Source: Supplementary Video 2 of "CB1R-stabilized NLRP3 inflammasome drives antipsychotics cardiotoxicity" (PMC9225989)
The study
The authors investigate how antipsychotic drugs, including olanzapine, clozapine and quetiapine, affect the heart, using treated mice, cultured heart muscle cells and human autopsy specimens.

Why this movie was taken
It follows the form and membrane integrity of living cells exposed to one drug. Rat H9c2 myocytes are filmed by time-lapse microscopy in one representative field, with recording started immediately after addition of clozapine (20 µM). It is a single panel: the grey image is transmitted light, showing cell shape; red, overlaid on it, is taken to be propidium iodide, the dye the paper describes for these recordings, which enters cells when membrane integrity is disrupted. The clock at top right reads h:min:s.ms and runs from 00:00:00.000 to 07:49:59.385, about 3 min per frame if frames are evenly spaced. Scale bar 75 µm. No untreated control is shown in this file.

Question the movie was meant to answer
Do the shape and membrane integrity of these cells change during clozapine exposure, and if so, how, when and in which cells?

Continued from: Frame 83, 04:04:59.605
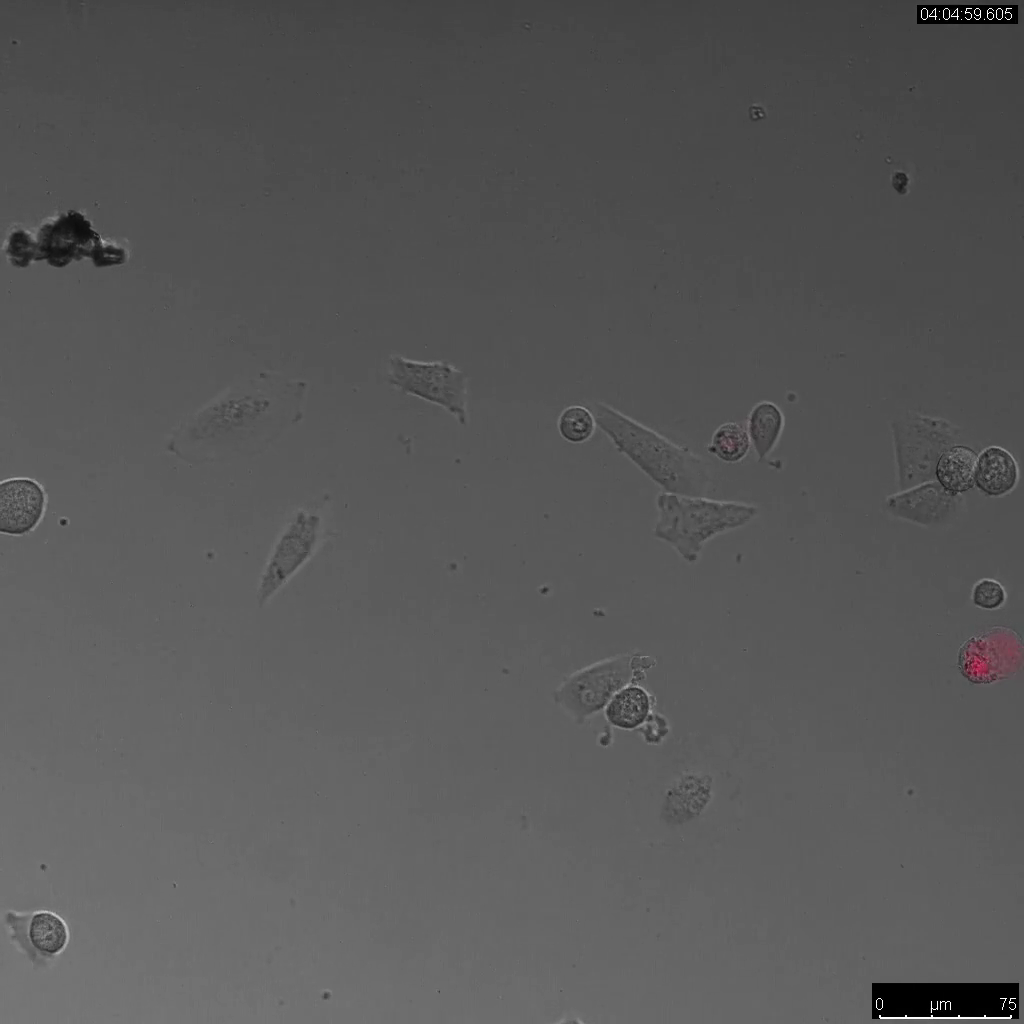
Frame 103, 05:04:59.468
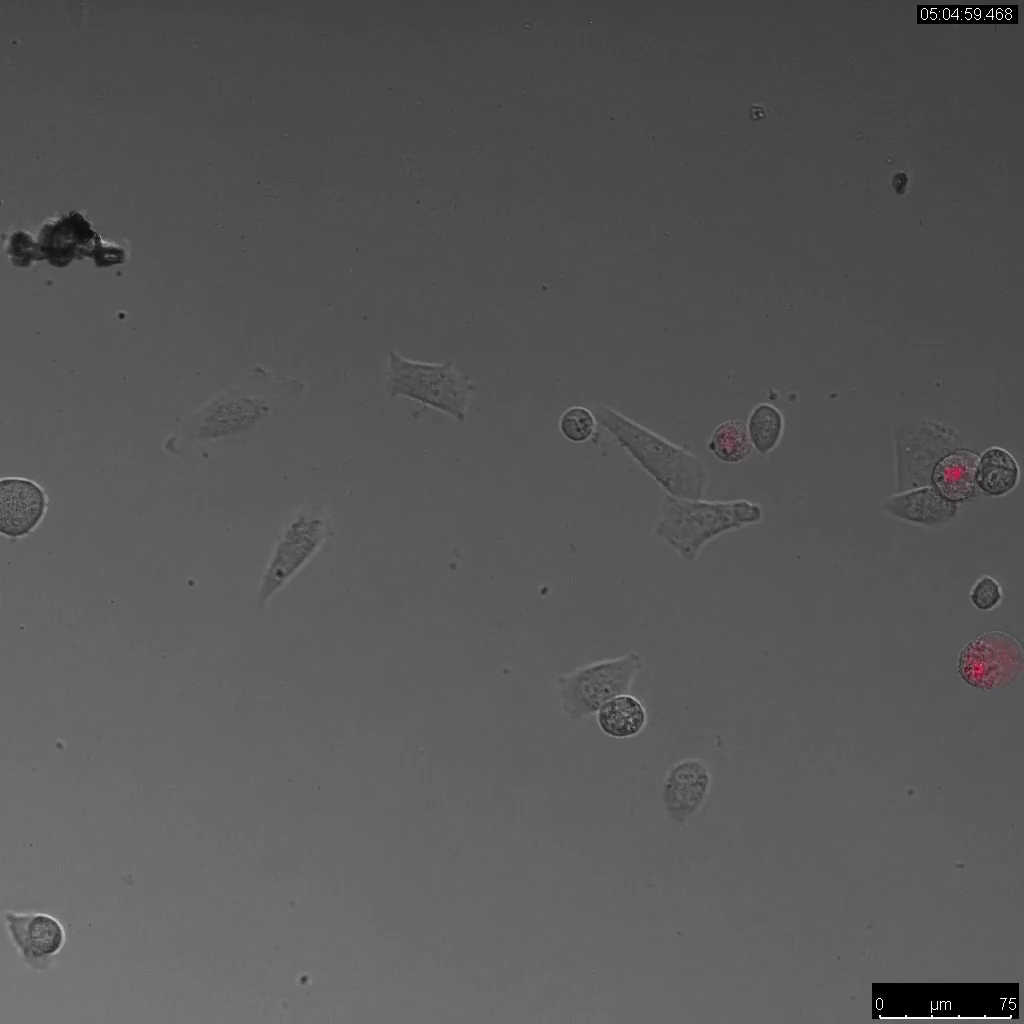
Membrane failure has reached a third cell, the first of the four-cell cluster to collapse. Propidium iodide is barely detectable there at 4 h 25 to 4 h 35 min, clear by 4 h 45 min and strong by 5 h 05 min, more than two and a half hours after it rounded at 1 h 45 min. The cell also becomes paler and widens from about 24 to 29 µm, so water probably enters as the barrier fails. Dye concentrates centrally, probably on nuclear DNA. Contraction, delay, then swelling and leakage fits secondary lysis after apoptosis, though another lytic pathway is possible. Its rounded neighbour, the second to collapse, still excludes dye. In the first leaking cell, balloon and body have merged into one broad, pale sphere about 36 µm across, as if its cortex no longer restrains the membrane anywhere.

The collapsed cell of the granular pair loses its beaded blebs by 4 h 25 min and is now a smooth, dye-free sphere; retraction or shedding could explain this. In the spread group, the lower cell stays attached while rounded lobes still come and go at different corners, suggesting repeated local cortical failure and repair. The pale cell, which had respread from a sphere, has contracted into a thicker oval.

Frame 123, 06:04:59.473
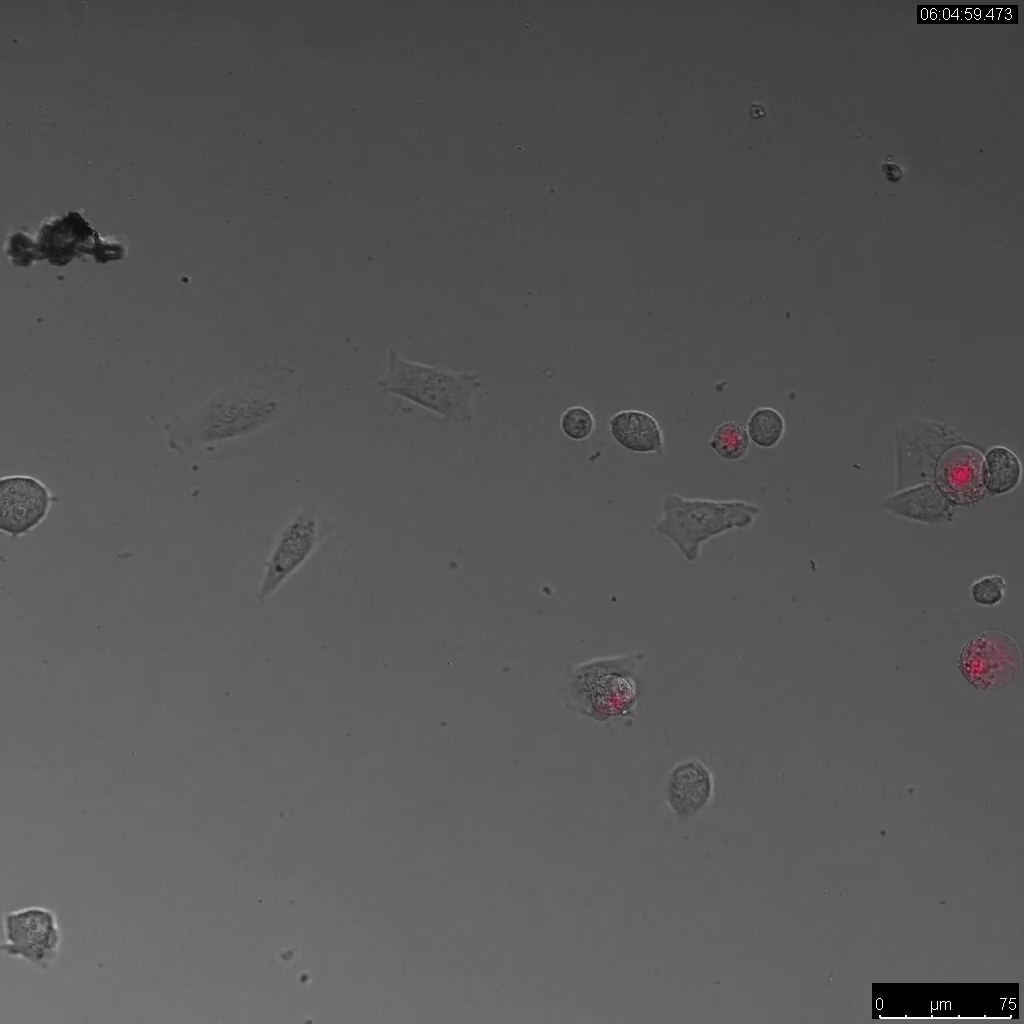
The rounded cell of the granular pair has become the fourth to leak, and its failure looks abrupt. Its body is still a smooth sphere at 5 h 35 min, with faint dye only around a tiny knob on its surface; by 5 h 40 min it is lobed, with a clear bleb and a central propidium iodide spot, about two hours after contracting. This again fits secondary lysis after apoptosis, though cytoskeletal or energy failure could also end this way. Its flat partner shows no detectable dye. In the same five minutes the leaking paired cell shrinks by about 2 µm and its dye draws into a brighter centre, as if swollen cytoplasm had escaped.

Collapse has also reached the elongated cell in the spread group. Still extended at 5 h 25 min, by 5 h 30 min it has pulled in from about 80 to 30 µm, with blebs at both ends. These disappear by 6 h 05 min, leaving a smooth, dye-free oval. Its former neighbour stays spread while blebs appear and vanish at different corners. The other paired oval cell has slowly lost its tail and become oval without blebbing.

The edge cell that had contracted above its skirt is spreading again, angular by 6 h 05 min and dye-free, so contraction can be undone even late. The cluster's leaking cell has widened slightly further, while its rounded neighbour still excludes dye.

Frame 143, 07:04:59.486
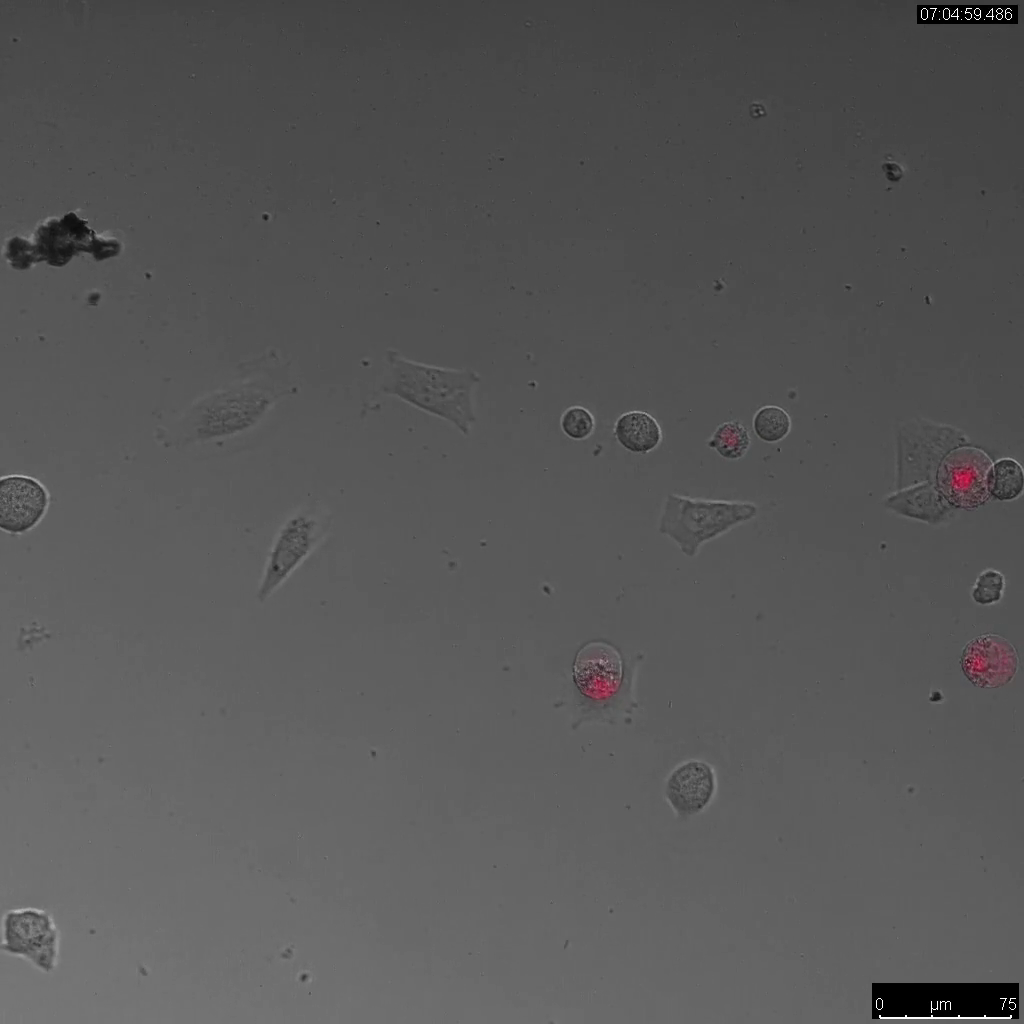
The fourth leaking cell, in the granular pair, is now swelling into a balloon, so its membrane failure is followed by loss of volume control. By 6 h 30 min a clear dome rises from one side, and by 7 h 05 min the cell has grown from about 24 to 33 µm along its long axis. Granules and most propidium iodide stay opposite the dome, which later gains weak signal. Water entry probably lifts membrane from a weakened cortex, as in the first leaking cell.

The flat partner thins early as the leaking cell drifts over it, and only a faint skirt with beaded remnants shows around the balloon. The partner may have contracted beneath it or fused into the same outline in this view, so its fate is unclear, although two cells were visible for two hours before this.

The cluster's leaking cell widens slightly further, but the first leaking cell is now shrinking slowly, from about 36 to 32 µm, so swelling does not continue indefinitely. The contracted elongated cell and the second paired cell become spherical but exclude dye, and the spread neighbour still makes transient corner knobs. No fifth cell leaks, and several flat cells remain attached, so susceptibility stays uneven.

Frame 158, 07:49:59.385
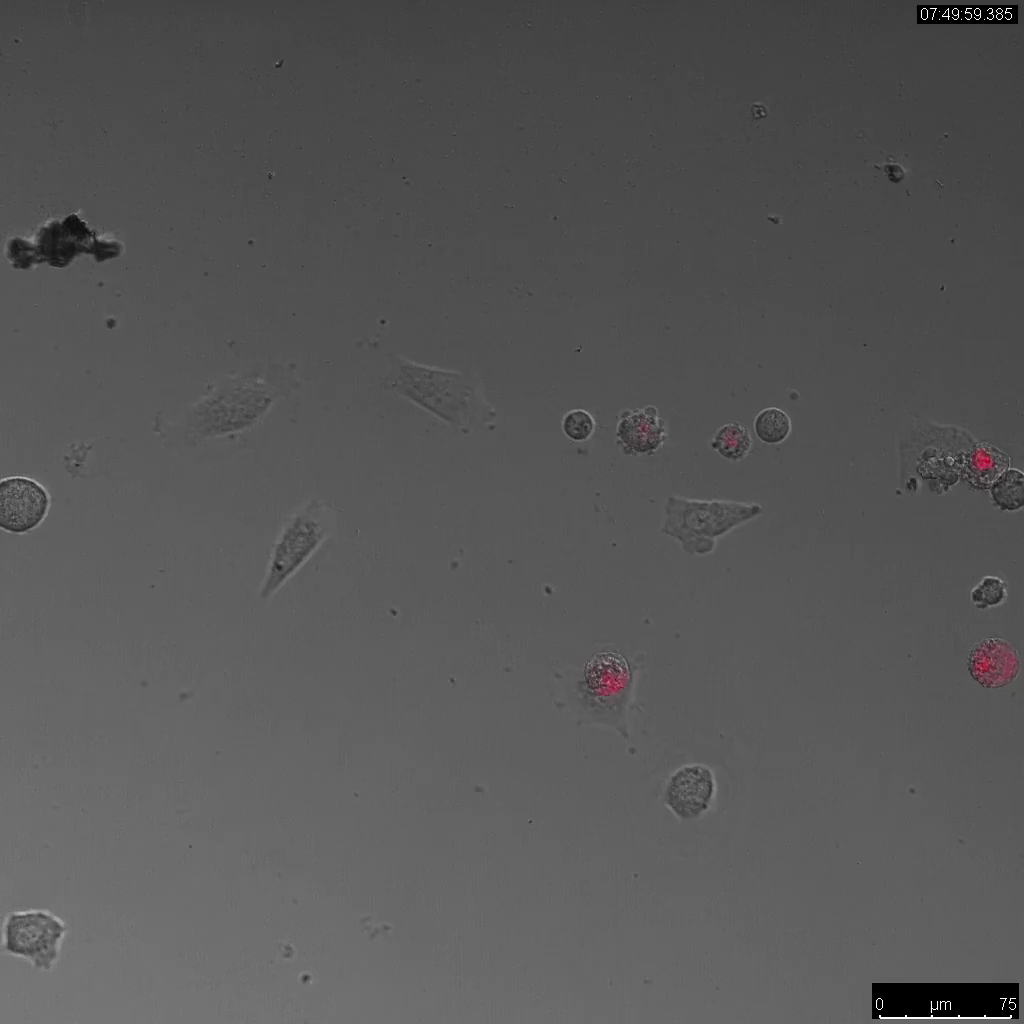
Swollen, leaking cells are now losing volume while rounding and leakage reach new cells. The cluster's leaking cell drops from about 33 to 26 µm between 7 h 10 and 7 h 20 min, leaving propidium iodide concentrated in its probable nucleus. The granular pair's leaking cell loses its dome between 7 h 40 and 7 h 45 min. Rupture of stretched membrane probably released water and cytoplasm. The first leaking cell instead shrinks steadily, to about 29 µm, with dye throughout; slow loss through an already leaky membrane would explain the lack of a sudden collapse.

The contracted elongated cell gains a trace of propidium iodide at 7 h 20 min, faintly visible by 7 h 30 min, while its outline is still smooth. Only by 7 h 50 min does it have many round blebs and a clearer central spot. This fifth leak comes about two hours after contraction, and here dye entry precedes the late blebbing. A third cluster member is flat at 7 h 35 min, collapses by 7 h 40 min and is a lobed, dye-free mass at the end.

The flat skirt beside the granular cell persists, so remains of its partner are probably still attached. Overall, rounding usually precedes leakage by one to three hours, but the rounded teardrop cell still excludes dye and several cells remain spread. Without a control, clozapine's contribution cannot be isolated.

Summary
H9c2 cells stay flat when actin tension is balanced by adhesion, and an intact membrane excludes propidium iodide. Some were already rounded or blebbed when clozapine was added. During the first 1 h 40 min, shape changes were mostly reversible: blebs disappeared, and one sphere spread by 1 h 45 min. That same frame shows the first abrupt collapse of a spread cell; others followed through 7 h 40 min, probably by adhesion loss and actomyosin contraction.

Dye was first detectable at 1 h 55 min and obvious by 2 h 10 min, in a round cell that had blebbed at the start, smoothed, then swelled; it went on to balloon. Four cells that contracted during recording leaked later, with dye first detected at about 3 h 25, 4 h 25, 5 h 30 to 5 h 40 and 7 h 20 min, roughly one to three hours after contraction. Most leaking cells swelled and later lost volume, two of them abruptly, as if volume control failed before the membrane ruptured. At 7 h 50 min, five cells carried dye, several rounded cells excluded it, and a few remained spread.

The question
Partly. Shape and membrane integrity both change, usually in that order and unevenly. The 0 and 1 h 05 min frames show shape changes without dye; 1 h 45 min shows collapse without leakage; 4 h 05 min shows two leaking cells beside rounded, dye-free ones; 7 h 50 min shows five leaking cells and survivors, including the isolated flat and tapered cells. Each leaking cell was already rounded, but rounding did not always bring leakage within the recording. Delayed leakage fits secondary lysis after apoptosis, yet dye and shape cannot identify the death pathway. With one field, no untreated control and cells abnormal at the start, the movie cannot attribute these changes to clozapine; the companion recording uses olanzapine and is not an untreated control either.

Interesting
Blebbing and contraction can be survived, but a smooth outline is no proof of recovery. The spindle cell blebbed repeatedly from about 1 h 25 to 2 h 05 min, yet was broad and spread at 4 h 05 and 7 h 50 min, without dye. An angular edge cell drew up into a compact oval by 2 h 25 min and had respread by 6 h 05 min. In contrast, the first cell to leak had smoothed its blebs by 15 min. Survivors may repair their cortex or adhesions better. I am confident of the shapes, not their cause; imaging actin and active caspase together would test it.

The delay between rounding and leakage varies widely. The teardrop cell excluded dye for over five hours after rounding, the first collapsed cluster cell for about 2 h 40 min, and a paired oval cell for little more than one hour. This could reflect differing energy reserves or death pathways. The timing is fairly certain; ATP and caspase reporters, with caspase or necroptosis inhibitors, could separate these.

Leaking cells lose volume at different rates. Two balloons deflated within five to ten minutes, the first leaking cell shrank from about 36 to 29 µm over two hours, and the paired cell changed little. Osmotic swelling followed by rupture is plausible. In other cells, final rupture is often an active step that depends on NINJ1 (PMC10307626), rather than osmotic pressure alone. I am only moderately sure, because a dome leaving focus could mimic deflation. Three-dimensional volume imaging, osmotic protectants and NINJ1 knockdown could test this.

